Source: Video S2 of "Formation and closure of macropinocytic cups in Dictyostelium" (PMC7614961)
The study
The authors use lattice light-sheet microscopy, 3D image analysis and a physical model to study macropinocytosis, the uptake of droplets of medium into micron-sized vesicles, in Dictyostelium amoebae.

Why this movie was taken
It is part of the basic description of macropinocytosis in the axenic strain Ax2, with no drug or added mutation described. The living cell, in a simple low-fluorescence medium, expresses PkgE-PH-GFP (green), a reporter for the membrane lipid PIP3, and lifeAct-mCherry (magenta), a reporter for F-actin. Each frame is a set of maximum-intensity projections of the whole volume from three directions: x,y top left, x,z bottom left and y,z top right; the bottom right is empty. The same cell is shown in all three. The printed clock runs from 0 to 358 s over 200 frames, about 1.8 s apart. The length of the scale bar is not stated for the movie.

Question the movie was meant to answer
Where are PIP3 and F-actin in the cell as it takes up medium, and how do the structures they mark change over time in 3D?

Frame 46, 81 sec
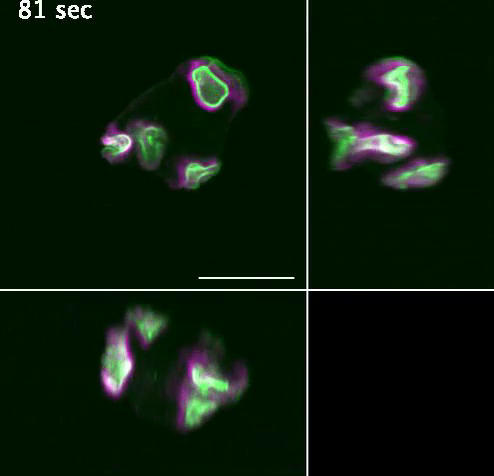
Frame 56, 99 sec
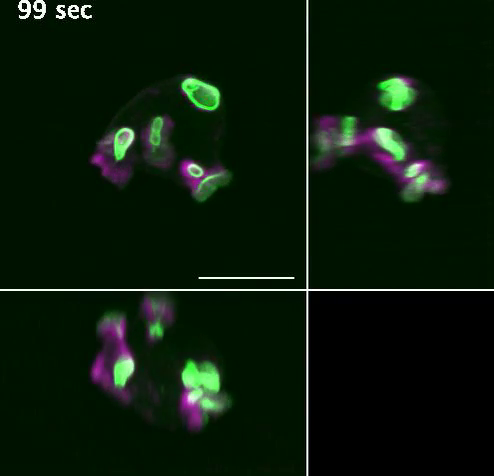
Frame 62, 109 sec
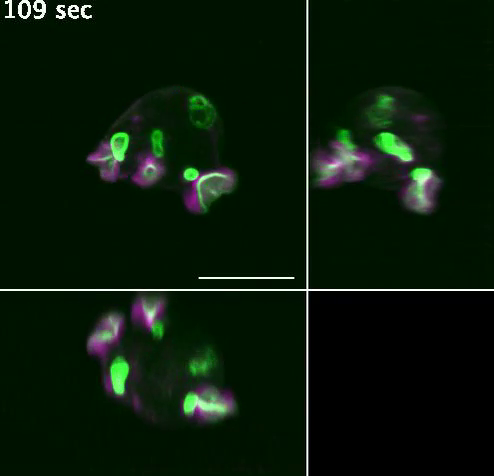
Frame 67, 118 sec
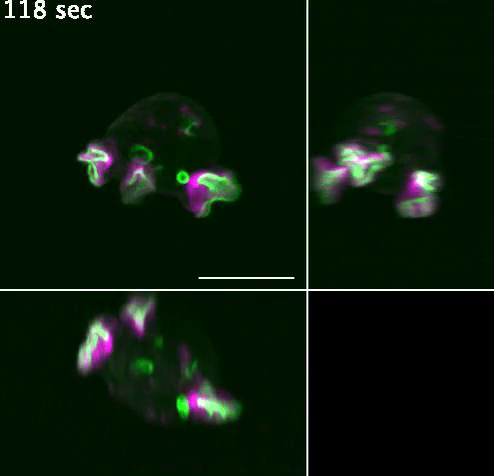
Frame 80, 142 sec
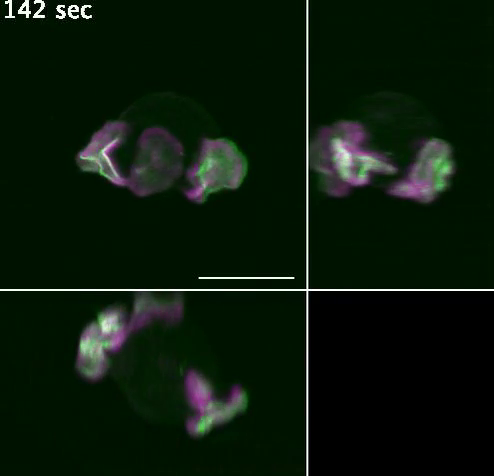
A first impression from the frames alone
After separation the two membrane products lose their markers in opposite orders: the vesicle sheds F-actin first, the abandoned lip loses PIP3 first. Seen: at 194 s a PIP3-positive sheet lies outside the third projection's vesicle. By 203 s that lip is F-actin-rich and nearly PIP3-free, while the vesicle is strongly PIP3-positive with thinning F-actin. The marginal ruffle's lip also loses PIP3 by about 86 s and its actin only after 90 s, while its vesicle drops actin by about 106 s and PIP3 afterwards. Known: new macropinosomes lose actin before PIP3. Inference: pinching off may split one coupled PIP3/actin patch into two products with opposite fates. For example, Ras/PI3-kinase activity could go with the vesicle while the actin nucleators stay with the lip. If so, actin at the lip can outlive its lipid cue by seconds, and the switch from cup to vesicle marks the moment of separation better than ring shape does in projections. The exceptions, lips that keep PIP3 and regrow (third projection at 99 s), may show what a lip needs to survive.

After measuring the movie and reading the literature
Surface lip loses PIP3 before actin after swallowing
When an axenic Dictyostelium cell seals a drink, the lip left on its surface lost the lipid PIP3 before its actin in all five closures measured, and in the three that could be followed to the end the new vesicle did the reverse; but the one closure measured in a non-axenic cell lost PIP3 first on both.

A macropinocytic cup that closes at its lip leaves two products: a vesicle inside and a lip on the surface. The reader proposed that they lose PIP3 and F-actin in opposite orders. In this one axenic cell that is largely right; as a general rule it failed the only independent measurement I could make.

On the lip, PIP3 halves before actin in 5 of 5 measured lip closures. In the big top ruffle lip PIP3 is at background by frame 49, while lip actin peaks at frame 50 and halves at 53. In the right cup a PIP3 sheet outside a closed ring fades in place while its actin mean rises. Only the top ruffle lets the lip's mean actin be followed to half; later lips merge with actin all over the surface. On the vesicle, actin halves 4-7 s before PIP3 in 3 of 3 closures followed to the end; two more are one-sided or censored. The full paired order is thus 3 of 5. A basal closure is the control: its lip keeps both markers while its vesicle sheds actin.

The test that went against: a DdB cell in Video S4. Its lip lost PIP3 with actin unchanged, as predicted, but its vesicle also lost PIP3 first, with vesicle actin rising. Fig S1E looks similar. An Ax2 complex closure agrees with the reader by eye only.

The modest reading is that lip closure carries the PIP3 domain inside; the strip left behind loses PIP3 in seconds and the existing actin goes more slowly. The order is seen; the cause is untested, and raw volumes, active-Ras traces and dye-exchange sealing were unavailable. The reader's idea that nucleators stay with the lip fares poorly: Scar/WAVE survives one frame on a PIP3-free lip and is gone in the next (Fig 3). The rise of lip actin is not specific to PIP3 loss, since it also occurs in the basal control and is absent in two lips. Nor can the switch date separation, given PIP3-positive tethers of 10 s or more and a vesicle that did not switch.

The source paper says residual lip PIP3 fades and that failed cups lose PIP3 then actin, and it pictures both products in Figs 1D and 4A. Its plots stop at closure. What remains is post-closure timing in one cell, and a hint that vesicle order varies.

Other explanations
1. Projection or membrane transfer removes lip PIP3. For: only maximum projections. Against: in B a sheet outside a closed ring fades in place at near-constant lip area. About 15%.
2. Rise of lip actin is rim compaction, or ordinary cup actin unrelated to PIP3 loss. For: actin also rises in the basal control where PIP3 is kept (56 to 80), and does not rise in E or in the DdB lip. About 60% for the rise; it leaves the order untouched.
3. Late lip signal is general surface actin. For: the whole surface becomes actin-rich after about frame 120. Against: in A the surround is bare. Affects the lag in B and C; about 30% there.
4. Vesicle PIP3 draws the PH probe from the lip. Against: the basal-closure lip keeps its signal beside a bright vesicle. About 10%.
5. The DdB reversal is a tracking or projection error (neighbouring actin over a shrinking vesicle). For: the mask shrinks from 407 to 60 px. Against: outlines and frames show the vesicle turning from white-green to magenta. About 25%.
6. Bleaching, bleed-through, saturation, splicing. Against: opposite channel changes in the same frames. Under 3%.

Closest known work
PMC7614961 (source, opened) is nearest. Same: residual lip PIP3 fades, vesicles lose both markers, failed cups lose PIP3 then actin, and Figs 1D and 4A picture it. Left as new: only the timing of the two markers on lip and vesicle after successful closures, in one cell.
PMC7616836 (opened at passages): same group's review; PIP3 mostly enters the vesicle, Scar/WAVE at lip during closure; no marker-loss order at the lip.
PMC8355319 (opened at passages): mammalian light-sheet sealing study; no residual-lip order in the passages found.
PMC8590015 and PMC2851664: search openings only, not opened.

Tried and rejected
A check tracking failed in A and D and jumped object in E; a check reseeded but lost C for frames 111-120; a check retracked A-E with three thresholds. Late vesicle values (A after 62, B after 122, C after 125, E after 195) and DdB after 201 rejected as lost or contaminated. Rejected claims: opposite order as a general rule (DdB); nucleators staying long at the lip; lip actin rise as a response to PIP3 loss (also rises in the basal control, absent in E and DdB); marker switch as proof of scission; Video S3 as an independent repeat. Video S6 sampled only. Video S7 not opened (five-movie limit); its frames were seen in Fig 4.

